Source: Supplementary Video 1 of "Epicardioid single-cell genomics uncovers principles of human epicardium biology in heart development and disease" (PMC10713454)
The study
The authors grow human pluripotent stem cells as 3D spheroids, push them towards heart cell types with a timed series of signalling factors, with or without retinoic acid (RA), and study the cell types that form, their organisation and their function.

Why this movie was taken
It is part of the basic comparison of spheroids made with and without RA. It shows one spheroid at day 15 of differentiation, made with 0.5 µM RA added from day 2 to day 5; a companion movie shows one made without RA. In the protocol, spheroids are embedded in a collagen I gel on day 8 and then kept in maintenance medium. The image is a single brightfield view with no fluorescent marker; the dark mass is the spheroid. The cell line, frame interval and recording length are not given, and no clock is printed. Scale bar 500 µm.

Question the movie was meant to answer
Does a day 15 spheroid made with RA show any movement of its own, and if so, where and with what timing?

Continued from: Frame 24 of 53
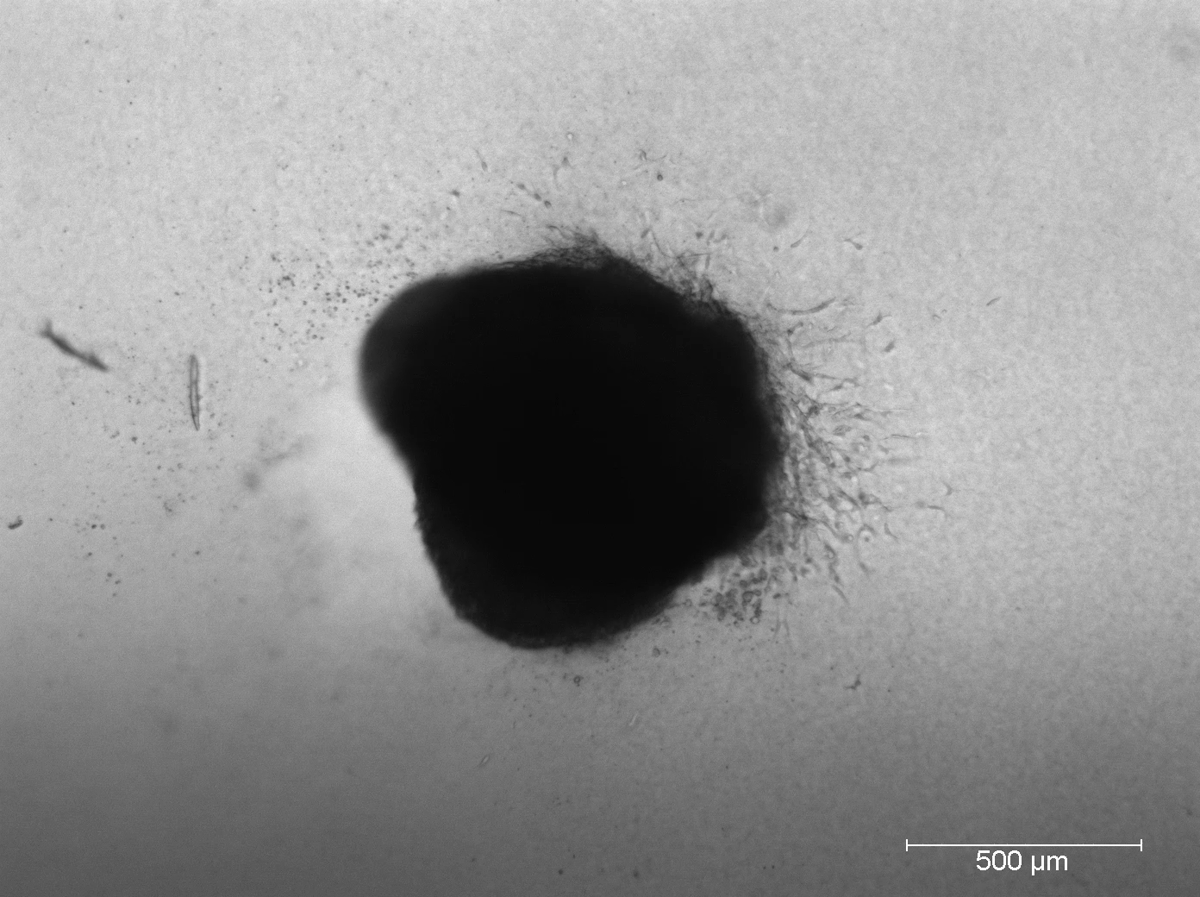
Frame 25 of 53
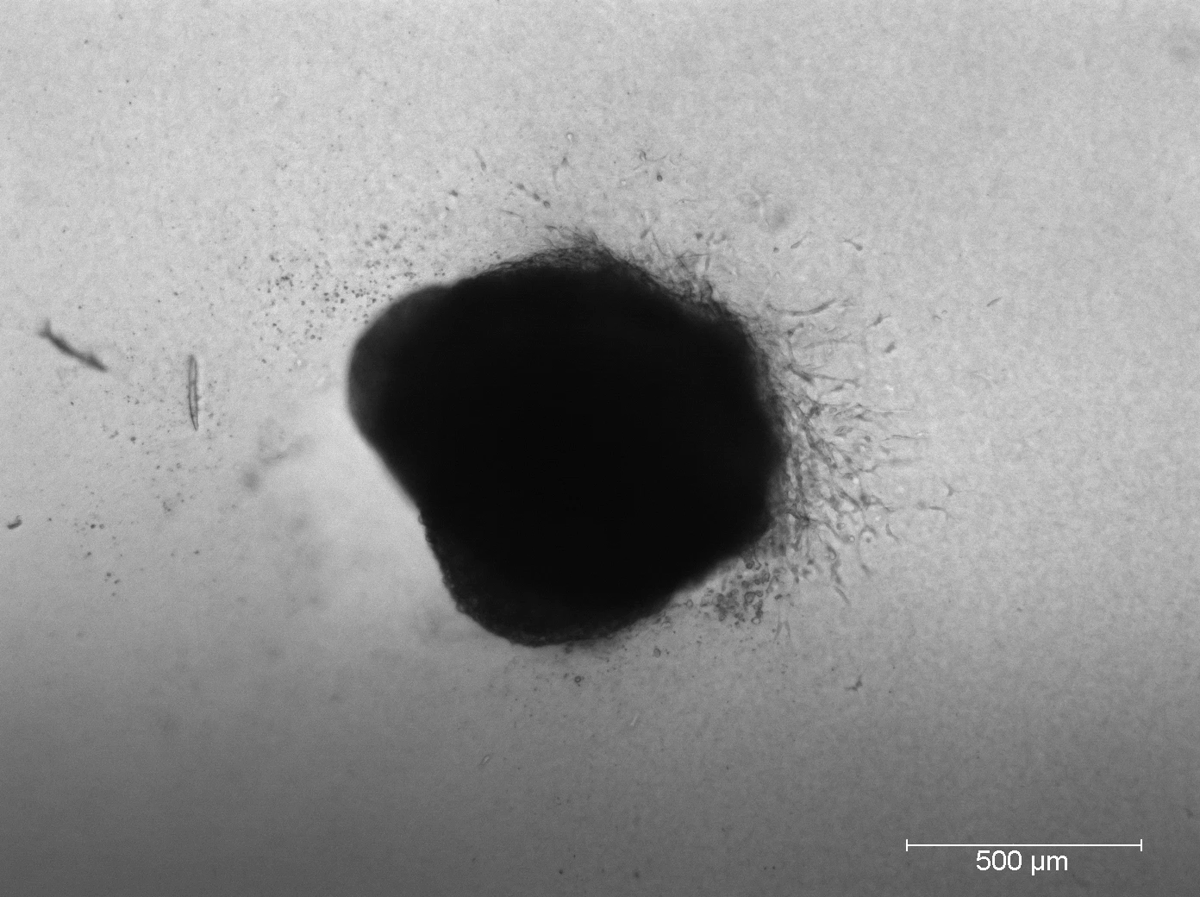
The heart muscle completes its third contraction, so frame 24 did catch it partway through shortening and a weak beat is ruled out. The lobe swings outward by roughly another 25 µm, the flank below it draws inward by about 12 µm, the notch straightens and the shoulder dent reappears, while the lower margin adds little because it had nearly arrived. Total excursion, about 35–40 µm at the lobe, matches the earlier beats, suggesting that the same coupled muscle was recruited with similar force.

Comparing frame 24 on the way in with frame 8 on the way out separates timing from geometry. With the lobe near two-fifths of its travel in both, the flank is near three-fifths in both, so lobe and flank move as linked parts with no lag resolved between them. The lower margin, however, was mostly shortened in frame 24 and mostly released in frame 8. It therefore leads in both phases, probably through earlier activation there, although uneven stiffness and drag remain possible.

Full contraction now falls at frames 6, 16 and 25. The earlier eight-frame interval therefore exaggerated the change: this beat was sampled earlier in its rise, and the spacing is closer to nine frames, only modestly shorter than the first.

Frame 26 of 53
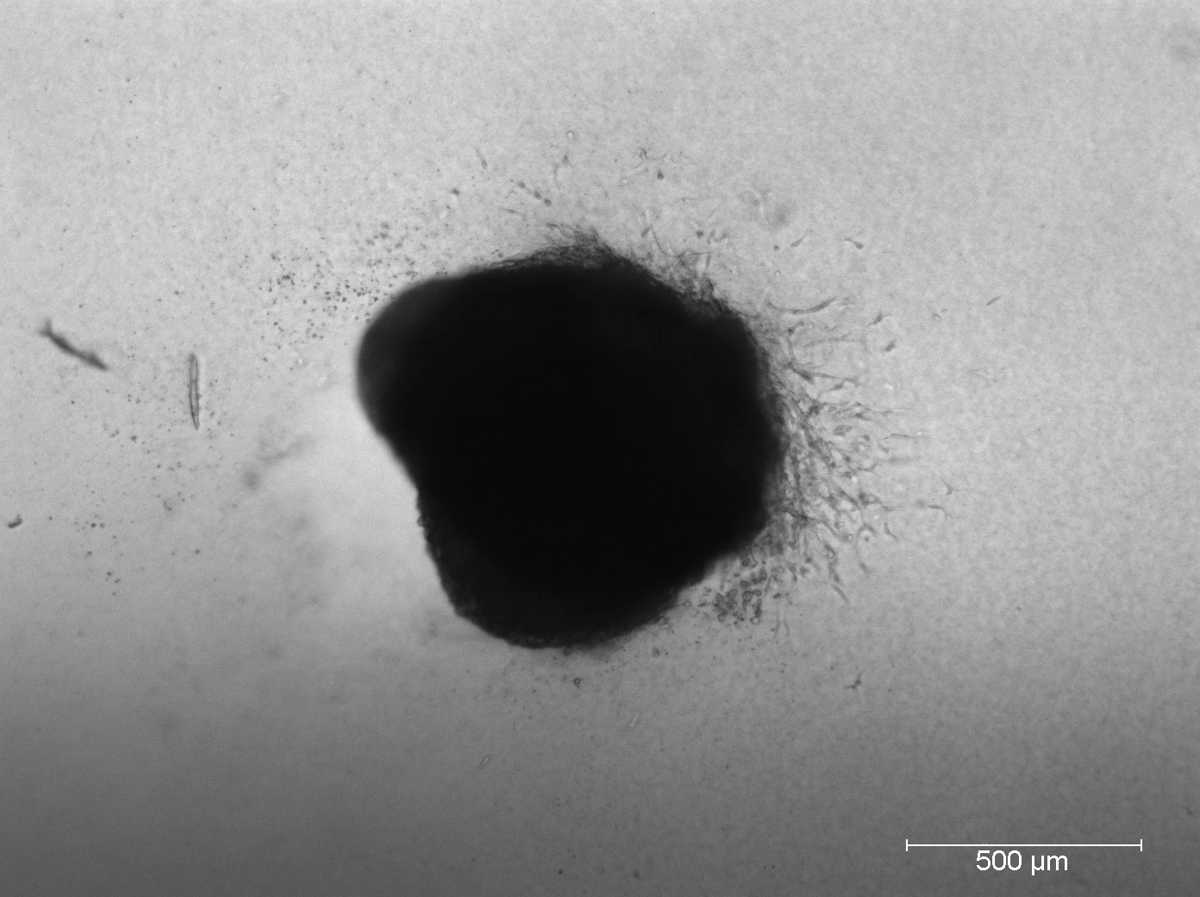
The heart muscle has begun relaxing from its third beat, this time with no repeated full-contraction frame. In one step the lobe margin withdraws by roughly 20 µm, about half its excursion, and the notch reopens. The lower margin has released more than half of its lift, whereas the flank has given back only about a quarter of its shift, some 5–7 µm. The shoulder dent smooths out and the bulge beside the invading cells is about half gone. The lower margin again runs ahead of the lobe.

Frame 26 resembles frame 8, yet frame 24 was still mid-rise where frame 6 was already fully shortened. This beat may therefore have held its force slightly more briefly. In other heart tissue, a shorter rest often shortens the next action potential and calcium transient, which could explain it, but the difference is less than one frame and unproven.

Equivalent relaxation at frames 8 and 26 gives about nine frames per beat on average. At frame 17, midway, the second beat was still fully contracted at the lobe, which supports a mildly irregular rhythm: a first interval above nine frames and a second nearer eight, slightly shorter than I suggested at frame 25.

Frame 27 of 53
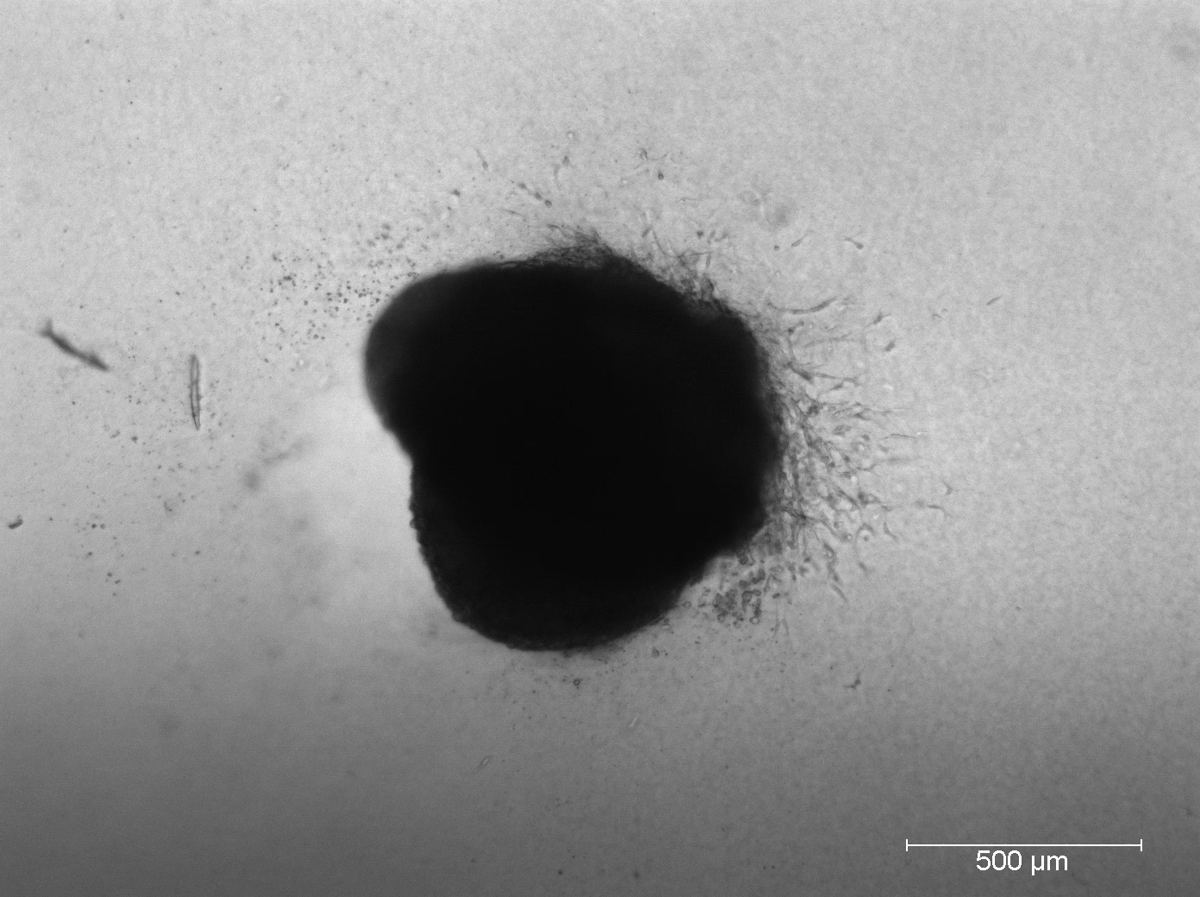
The heart muscle has nearly completed relaxation from its third beat. The lobe margin withdraws by roughly another 15 µm, and the flank below it moves outward by about 15 µm, so the notch sharpens back into a fold. With the previous step, most of the 35–40 µm excursion is recovered, leaving the tissue near its resting outline. The lower margin settles slightly, and the bulge beside the invading cells subsides.

This second step is nearly as large as the first at the lobe and larger at the flank, so the late slowing seen after the earlier beats is less obvious here. The muscle probably was sampled on the steeper part of its relaxation, with cross-bridges still detaching quickly and stretched tissue still recoiling. If so, frame 26 fell slightly earlier in relaxation than frame 8, which weakens my suggestion of a shorter hold in this beat and makes the nine-frame average approximate.

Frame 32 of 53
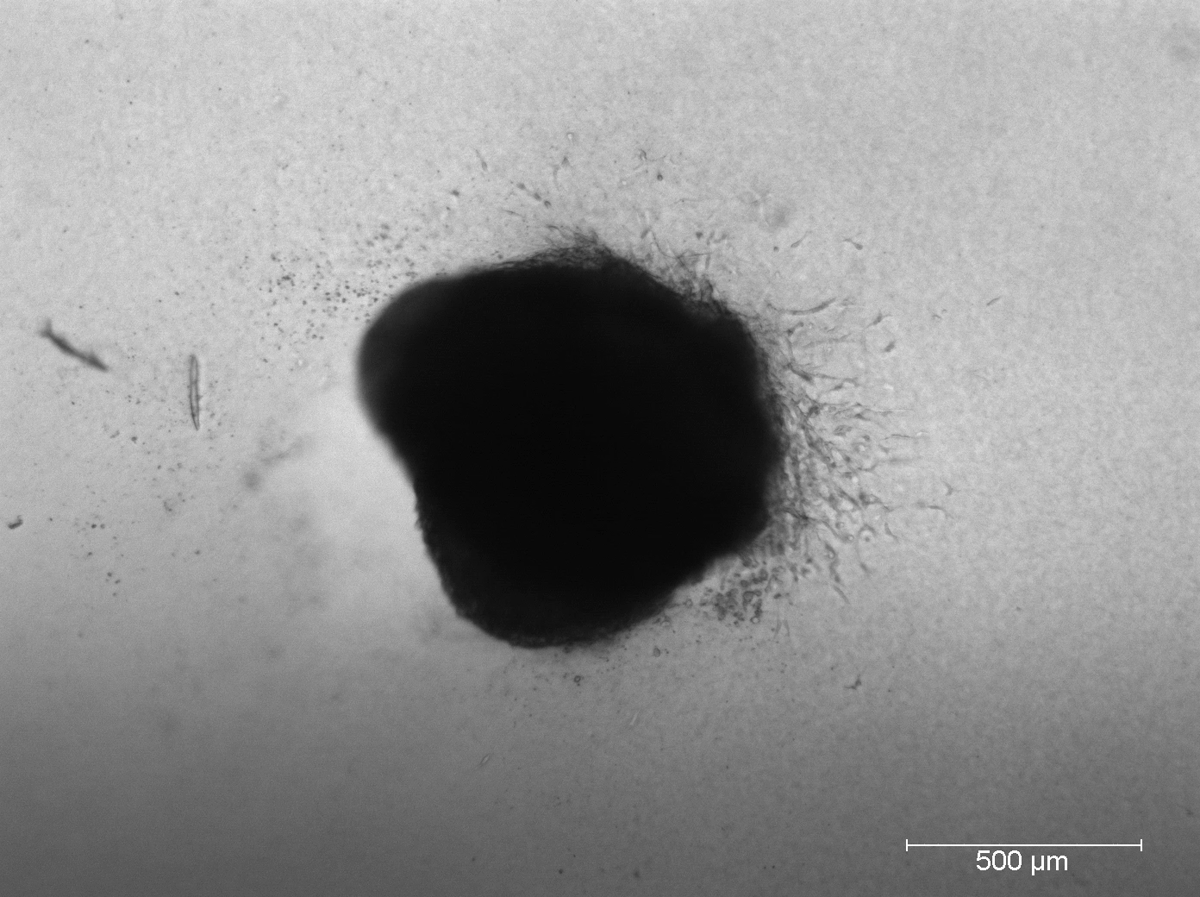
The heart muscle starts a fourth contraction, again apparently caught partway through shortening. The spheroid holds its resting outline from about frame 28 through 31, so relaxation from the third beat was essentially complete. At frame 32 the lobe has swung outward by roughly 15 µm, about half its usual travel, and the notch opens. The flank has covered about two-thirds of its inward shift and the lower margin is nearer to full shortening, lifted by more than 10 µm. A weaker beat is less likely given this uneven pattern, which repeats frame 24 with every region slightly further along, but the next frame must confirm it.

Frames 24 and 32 sample nearly the same phase of the rise, giving a well-matched interval of about eight frames. With the second interval also near eight and the first longer, the rhythm may be settling after one longer pause, probably because the pacemaking cells now reach threshold at a steadier rate. The order of movement is also preserved, with the lower margin first and the lobe and outgrowth-side bulge later, consistent with a repeated path of activation or force transmission through the same coupled muscle.

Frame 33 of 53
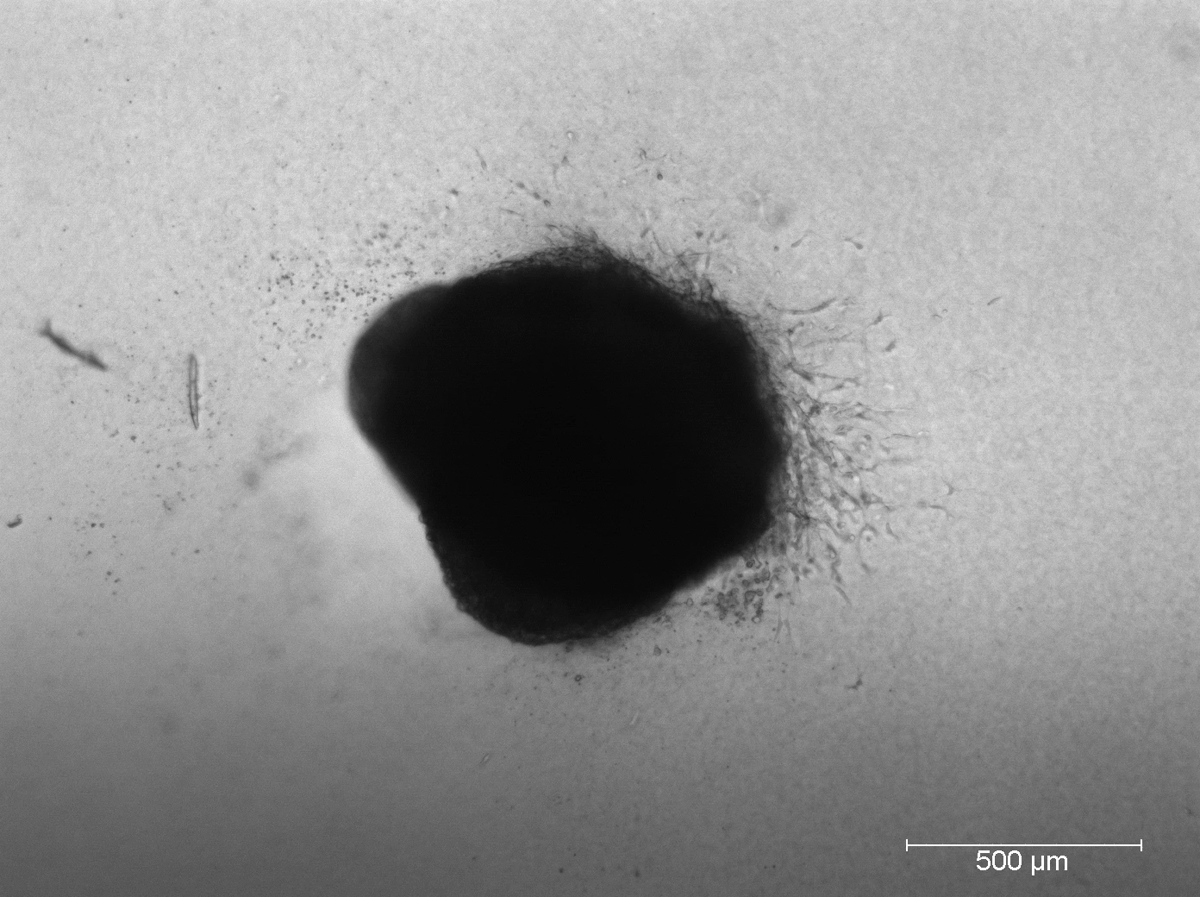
The heart muscle completes its fourth contraction, so frame 32 was a full-strength beat caught mid-rise. The lobe swings outward by roughly another 20 µm and the flank below it draws inward by about 10 µm, straightening the notch, while the outlines sharpen as if movement has slowed near peak shortening. Total lobe excursion, about 35 µm, matches earlier beats.

The lobe moves as a nearly rigid unit. Its shoulder sinks by roughly 10 µm in this step, re-forming the dent, while its notch side swings outward and toward the flank, filling the notch. The lobe's width at fixed distances behind its tip is the same in contraction as at rest. One side deepening while the other fills is what bending or rotation at the base would give, so squeezing and inflation of a fluid-containing lobe are not supported. Shortening of muscle across the notch could pull the lobe over, or the reshaping body could carry it; a silhouette cannot choose between them.

Frames 25 and 33 match just as 24 and 32 did, so the latest interval is close to eight frames and probably reflects steadier pacemaking. The outgrowth side again bulges, pushing the invading cells outward by about 6 µm.

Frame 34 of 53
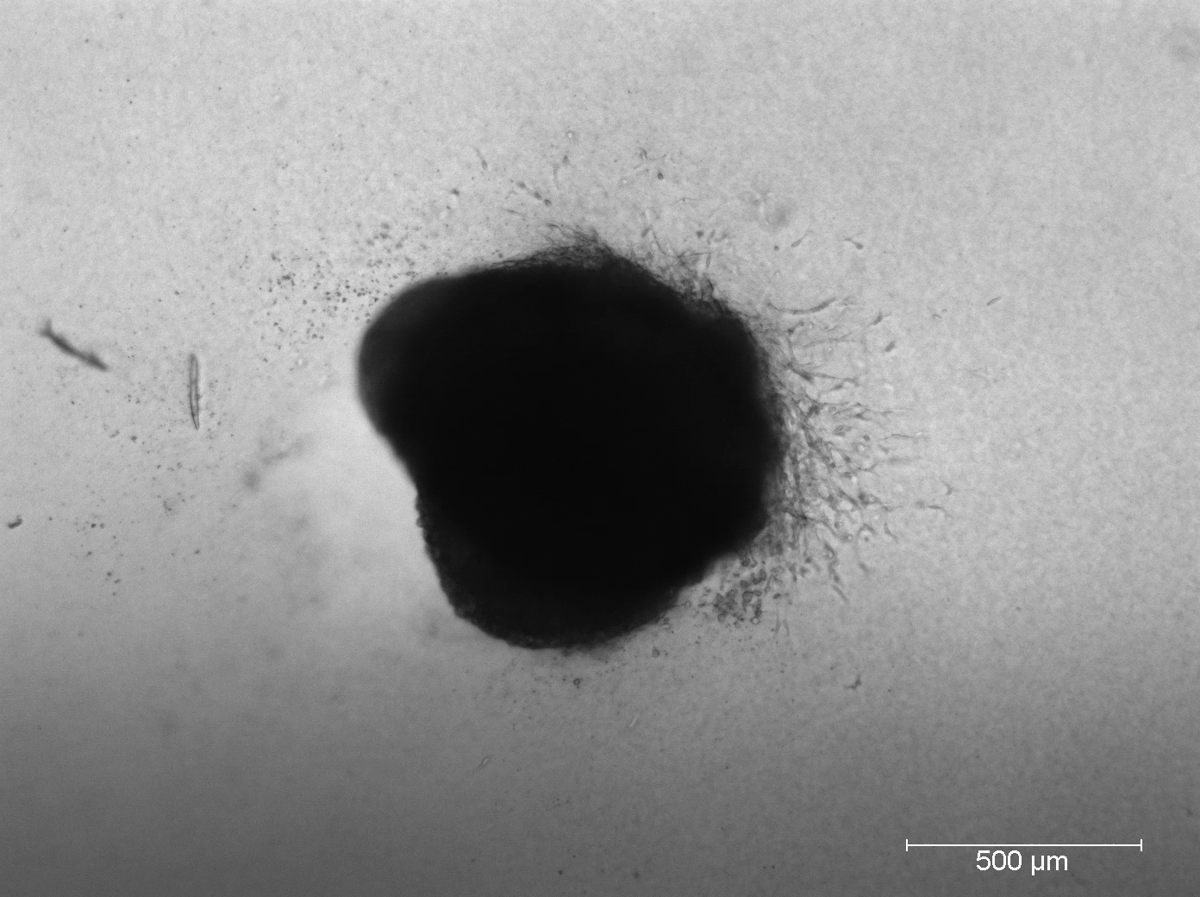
The heart muscle starts relaxing from its fourth beat, with only one near-peak frame before the reversal. The lobe margin withdraws by roughly 15–20 µm, about half its excursion, and the notch reopens. The shoulder rises by about 10 µm, erasing its dent, as the lobe swings back. The lower margin has released over half of its lift, while the flank moves outward by only about 10 µm and keeps more than half of its shift.

Frame 32 caught the lobe at the same halfway position on its way out. The flank sits at a similar fraction in both, so lobe and flank stay linked; the lower margin was nearly fully shortened then and is mostly released now. Its lead therefore recurs in contraction and relaxation, as in the previous beat.

Mid-rise, peak and partial relaxation at frames 32–34 closely repeat frames 24–26. The contraction cycle therefore has similar timing as well as amplitude in these two beats, eight frames apart. Calcium release and removal were probably also reproducible, with similar recovery time between beats. The match supports steadier pacemaking, but only over this latest interval.

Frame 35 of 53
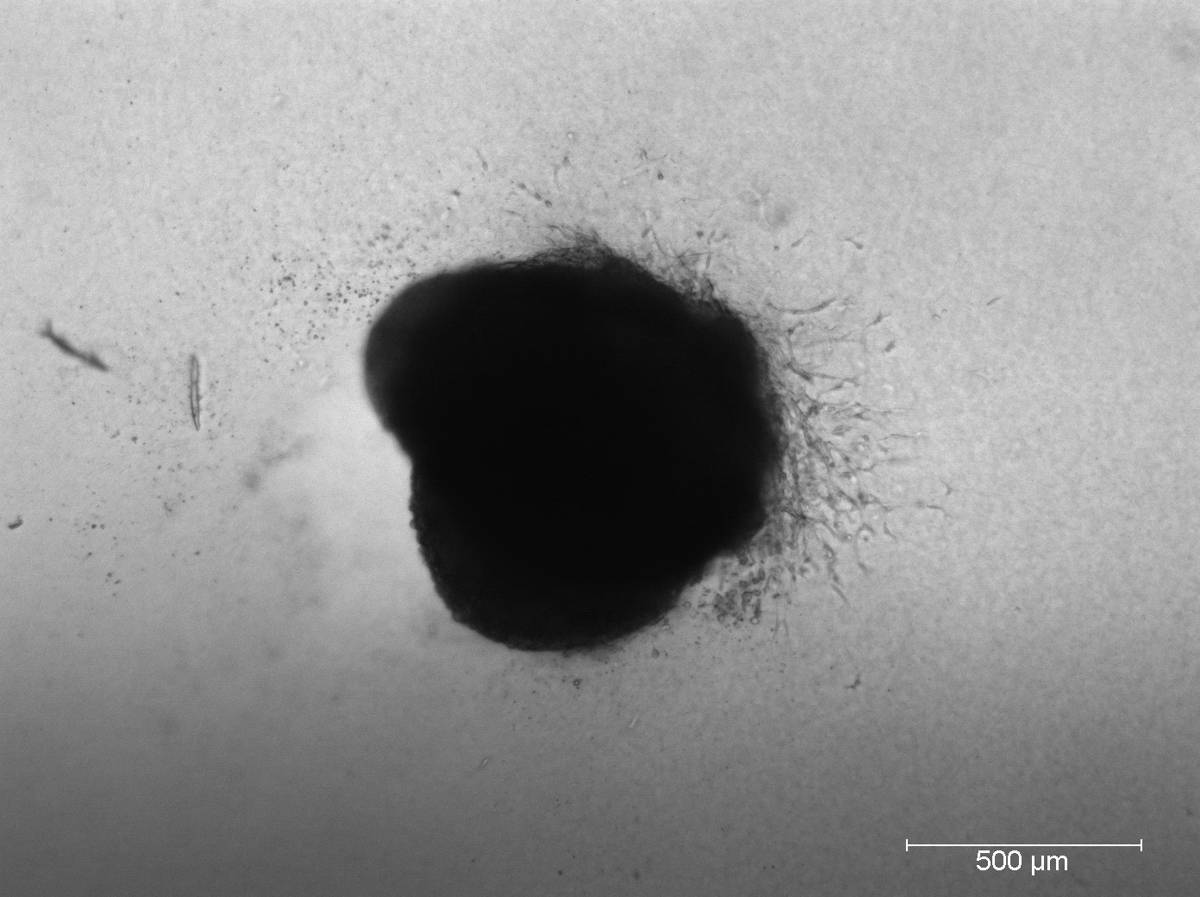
The heart muscle has nearly finished relaxing from its fourth beat. The lobe margin draws back by roughly another 15 µm, the flank below it moves outward by a similar distance and the notch folds sharply again. With the previous step, this recovers nearly all of the roughly 35 µm excursion. The margin beside the invading cells gives up the rest of its outward bulge, by up to about 8 µm.

Frames 32–35 repeat frames 24–27 in order and approximate size, so the match between these two beats now extends through relaxation. With about four quiet frames between them, the muscle probably had time to clear its calcium and refill its stores, consistent with this beat being undiminished.

Relaxation is spread over at least two steps, whereas the first two beats shortened fully within one. This supports the asymmetry noted at frame 9: cross-bridge detachment and elastic recoil outlast activation. The regions have by now converged on rest, so the lead of the lower margin is no longer visible.

